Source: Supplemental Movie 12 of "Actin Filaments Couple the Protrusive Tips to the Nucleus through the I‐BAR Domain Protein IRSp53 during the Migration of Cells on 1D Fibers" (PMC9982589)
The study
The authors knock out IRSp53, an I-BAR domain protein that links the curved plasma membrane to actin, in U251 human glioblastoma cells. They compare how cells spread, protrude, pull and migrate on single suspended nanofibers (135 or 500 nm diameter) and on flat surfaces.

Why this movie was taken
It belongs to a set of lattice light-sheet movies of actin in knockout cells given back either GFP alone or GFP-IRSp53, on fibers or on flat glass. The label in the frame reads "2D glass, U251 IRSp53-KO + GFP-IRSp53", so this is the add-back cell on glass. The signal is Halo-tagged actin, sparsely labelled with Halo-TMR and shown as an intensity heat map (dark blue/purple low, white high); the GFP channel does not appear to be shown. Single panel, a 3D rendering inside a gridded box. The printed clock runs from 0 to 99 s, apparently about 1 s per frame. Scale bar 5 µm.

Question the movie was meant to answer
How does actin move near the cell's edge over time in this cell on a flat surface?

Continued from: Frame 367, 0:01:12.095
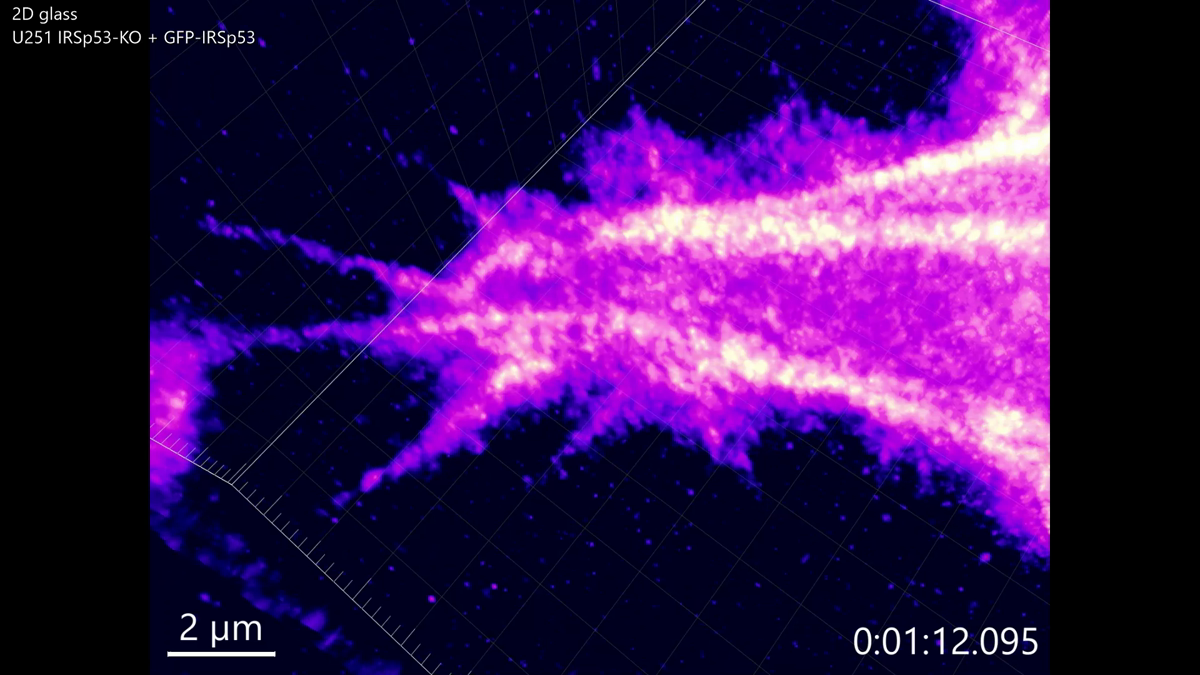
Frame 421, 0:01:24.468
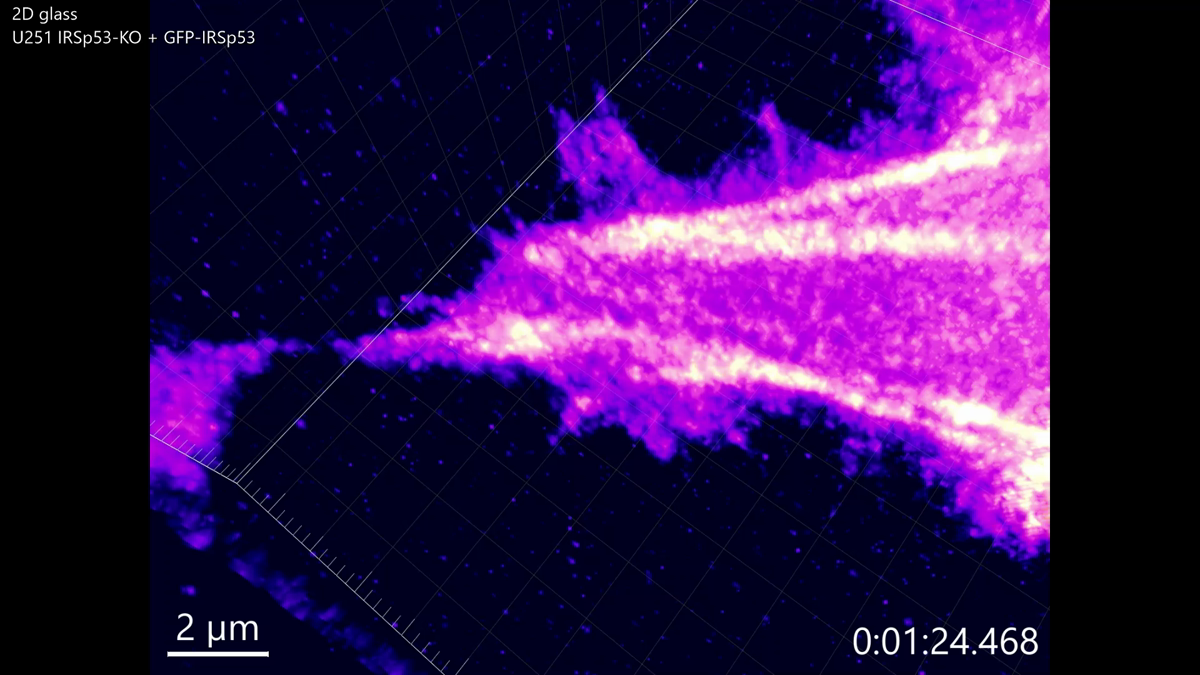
The arm gives up its independent protrusions and gathers actin into a single taper aimed at the foot, as its broad end draws back by more than 1 µm. The long finger first thins and becomes beaded while its tip holds or gains slightly. After about 79 to 80 s it shortens by roughly 3 µm in four seconds, about 0.8 µm/s, and is gone by 84 s. That is much faster than actin flow usually carries an edge rearward, so tip detachment followed by pulling or rapid filament breakdown is likely.

The spike toward the foot keeps its length until about 78 s, then swings against the tether within two seconds. The two appear as one strand by 82 s, perhaps zipped together, before only a stub remains beside it. At the neck, the dim gap closes and actin concentrates in a bright focus at the tether's root, probably from inward contraction. The tether's actin breaks into gaps without foot recoil, favouring a low actin-borne load, though membrane may still connect them.

On the arm's flank, a web thins into ribs and points, while the stress fibers hold their layout.

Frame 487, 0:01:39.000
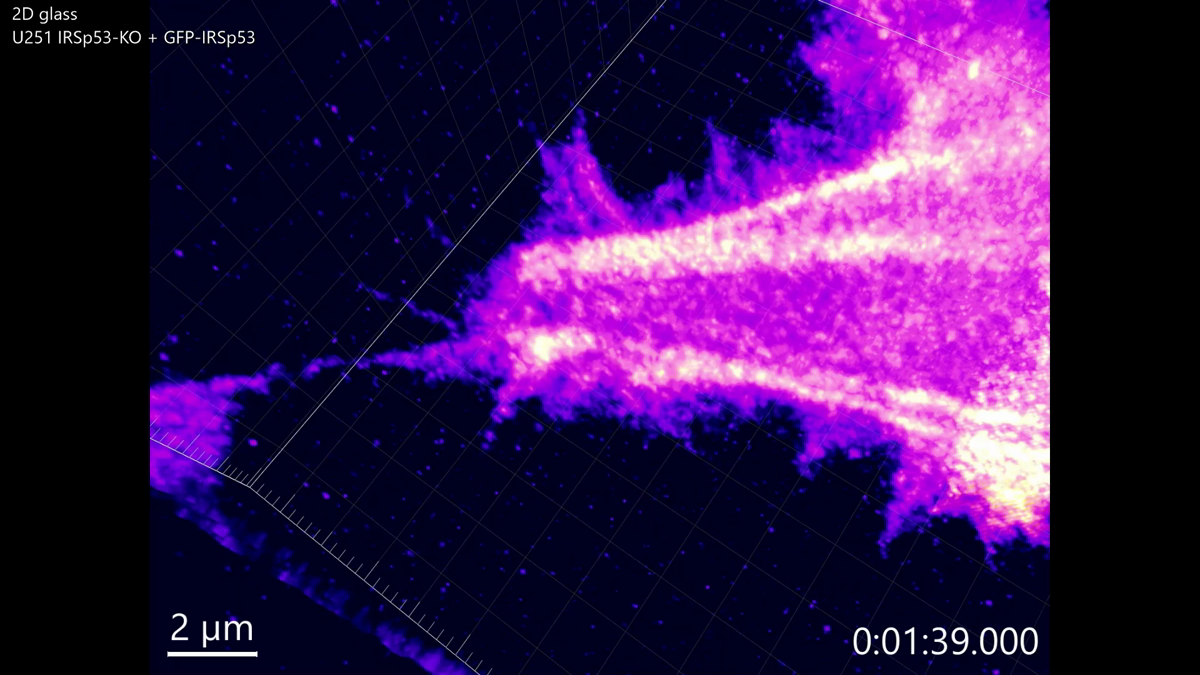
The arm sends out a new actin spike at the neck and loses it again within about 12 s, so protrusion there is rapid and short-lived. The stub beside the tether lengthens to about 3.5 µm by 91 s while swinging away from the foot. Its peak rate, near 0.5 µm/s, exceeds typical filopodial elongation, so actin refilling an existing membrane tube, or a spike moving into better view, may contribute. It holds until about 93 s, then breaks into beads along its old line rather than shortening toward its root. That favours filament loss within the shaft over wholesale retraction. A fainter strand remains nearer the tether, and a short new spike leaves the other side of the neck by about 97 s.

The neck's bright actin focus moves toward the cell body, continuing a drift that reaches about 1 µm over the last 30 s, as expected of inward flow or contraction at the retreating front. The tether regains a nearly continuous actin thread before gaps return, so the link was probably not severed. On the arm's flank, the web withdraws by roughly half a micrometre, while short spikes emerge nearer the cell body. Opposite, the forked web gains a curved rib, probably bundled fibers of actin. The main stress fibers persist, although the two along that side blend near the front.

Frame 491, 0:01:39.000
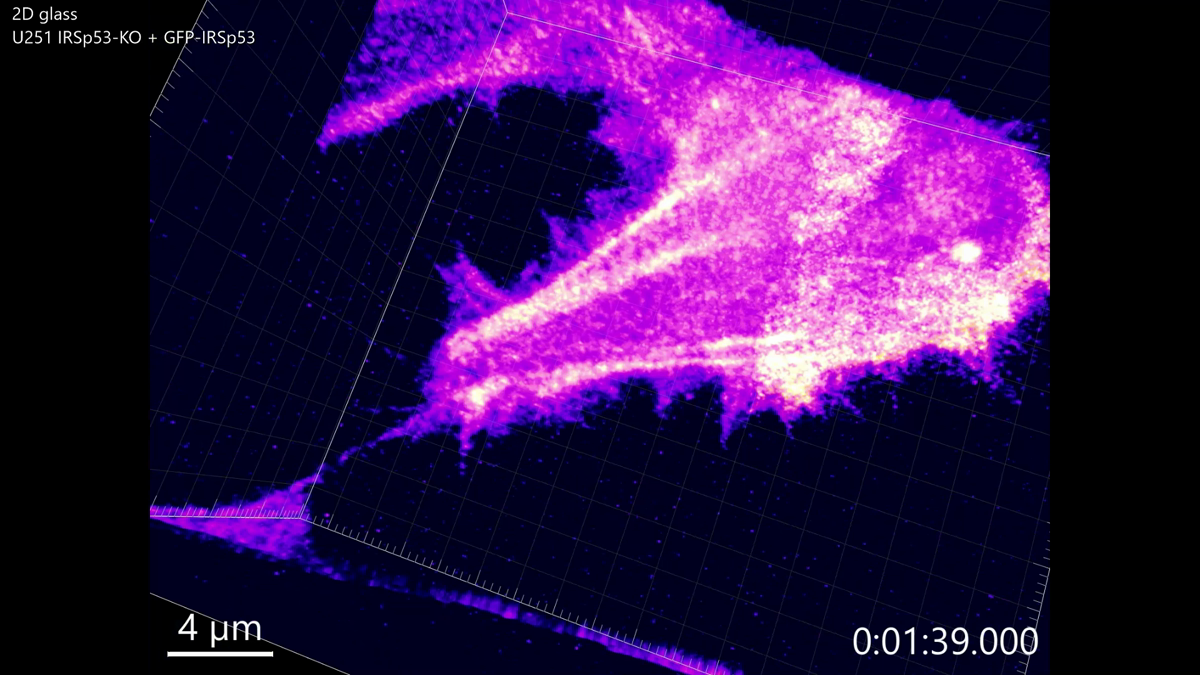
The cell does not advance in time here: the clock stays at 99 s while the view pulls back and turns, so the arm's apparent swing and shrinkage are not contraction.

The wider view places the protrusions in context. The cell still has its broad body, two arms and a concave margin between them, so about 99 s of rapid turnover at the neck has not visibly changed its overall polarity. The arm's stress fibers run back in two groups: those beside the concave margin fade into a granular network, while the opposite pair enters dense actin behind the spiky edge. Tension could therefore be spread through the body's actin network, though overlapping layers in projection could look the same.

The actin-poor oval persists, which fits a nucleus or a stable thin region. Beside it lies a bright focus roughly 1 µm across that did not stand out at 5 s. It could be an actin-rich patch assembled since then, or a probe aggregate that moved into place. The tether looks thin but nearly continuous, supporting a surviving link to the foot.

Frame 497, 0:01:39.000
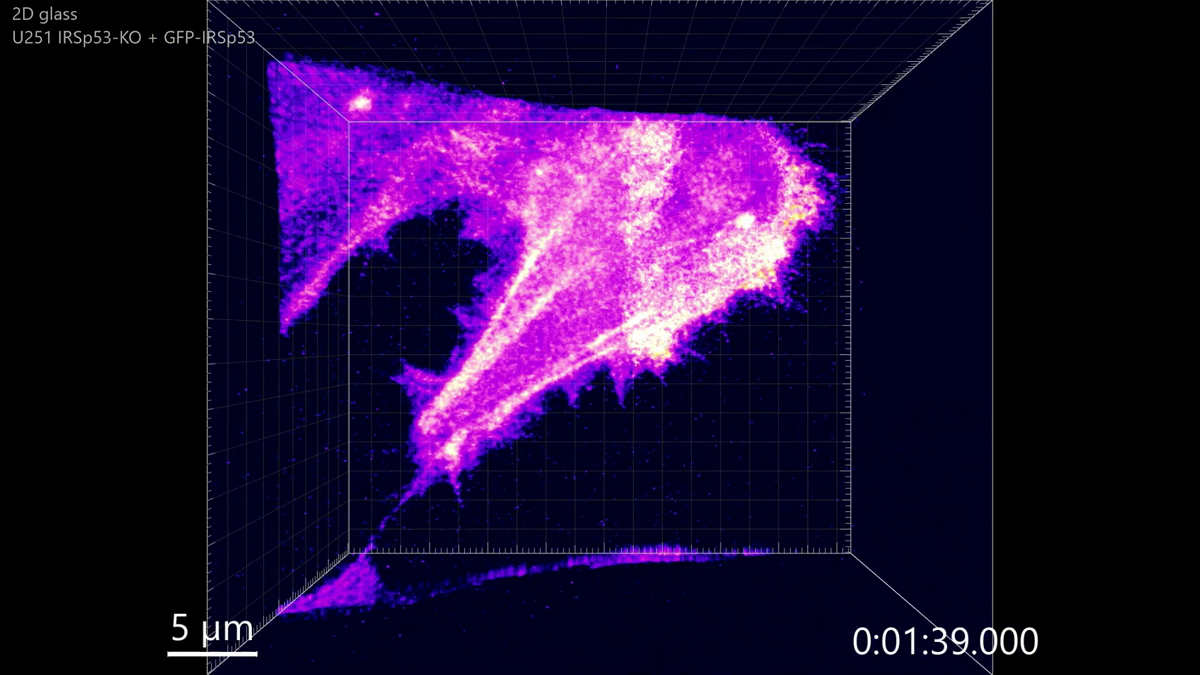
The cell does not advance in time here: the clock stays at 99 s while the view turns back to show nearly the whole volume, so its apparent narrowing is not contraction. This view matches the opening one, however, and so shows the net result of the 99 s. The arm's broad end has drawn back about 3 µm, leaving a thread to the foot. The concave margin has shifted: along the second arm it has withdrawn by nearly 3 µm, while at the base of the first arm it has filled in by about 2 µm. The bundle nearest that margin has lost its far segment in the cell body. Edge assembly and withdrawal have therefore been unevenly placed around a persistent bundle layout.

Dense actin wraps the whole rounded end, with short spikes along most of it, while the second arm holds dimmer, mottled actin. Filament assembly is probably concentrated toward that end, although a thicker cell there would add signal. The compact focus in the dimmer arm has been there since the start; an actin patch and a probe aggregate both remain possible.

The foot is cut by the volume's limit, and a separate actin-containing strip lies along the same limit beyond a faint gap. The foot may thus not be this cell's own adhesion: it could be a neighbour's margin, with the tether as a contact between cells.

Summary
This glioblastoma cell holds its shape with long actin bundles, probably contractile stress fibers, while rapidly rebuilding thin protrusions around them. At 0 s the bundles converge on a neck, and a thin link runs on to a foot. Until about 28 s the neck's finger lengthens, forks, fuses and swings, while its root slides toward the cell body. By 43 s it has shortened, and an actin-poor sheet has spread about 2 µm, probably by branched assembly. From 45 to 64 s that sheet withdraws, leaving ribs and spikes. Most spikes are lost or folded against the link by 84 s, and one more grows and breaks into beads by 99 s.

The matching opening and closing views show the net result: the arm's broad end has drawn back about 3 µm, leaving a thread to the foot. The concave margin has shifted, withdrawing along the second arm and filling in beside the first. The bundles keep their layout within the arm, but one loses its far segment in the cell body. IRSp53 could support these curved edges, but its location is not shown.

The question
The movie answers this partly. Actin moves at the edge in short, local cycles: sheets and spikes advance, swing and withdraw over seconds to tens of seconds beside steadier bundles. The frames at 42.8 and 84.5 s show this best, with the sheet at its fullest and then gone; the 0 and 99 s frames show net withdrawal. Some actin structures can also be followed inward against the steady bundles: the finger's root slides at about 0.07 µm/s between 6 and 21 s, and the neck's bright focus moves about 1 µm over the last 30 s. This fits rearward flow, but these are whole structures, so filament flow itself remains inferred. View changes limit evidence from the rounded edge, where most actin lies. In the companion movie, a knockout cell with GFP alone on glass also reshapes small spikes at a drawn-out corner over a similar time. Such cycling is therefore not by itself evidence of IRSp53 action, and one cell of each kind cannot show what IRSp53 contributes.

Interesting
1. The withdrawing sheet leaves bundled ribs as spikes (45–64 s). Branched networks may disassemble before bundles, or membrane may simply collapse between attached ribs. I am fairly sure of the sequence, not the cause. Test with membrane and GFP-IRSp53 imaging, with and without the Arp2/3 inhibitor CK-666.

2. The last long spike breaks into beads along its line (93–99 s), suggesting filament loss inside a surviving membrane tube. I am moderately sure of the beading; sparse labelling and movement out of view could mimic it. Test with a membrane dye, denser actin labelling and cofilin imaging.

3. The arm's broad end withdraws while the foot stays linked, and the foot's own margin first fans toward the arm (to about 33 s) and then draws back. Tension may be redistributing as adhesion fails, or the foot may belong to a neighbour with its own protrusion cycle. I am confident of the withdrawal, unsure of the mechanism. Test with paxillin imaging, traction microscopy, laser cutting of the link and differently labelled neighbouring cells.

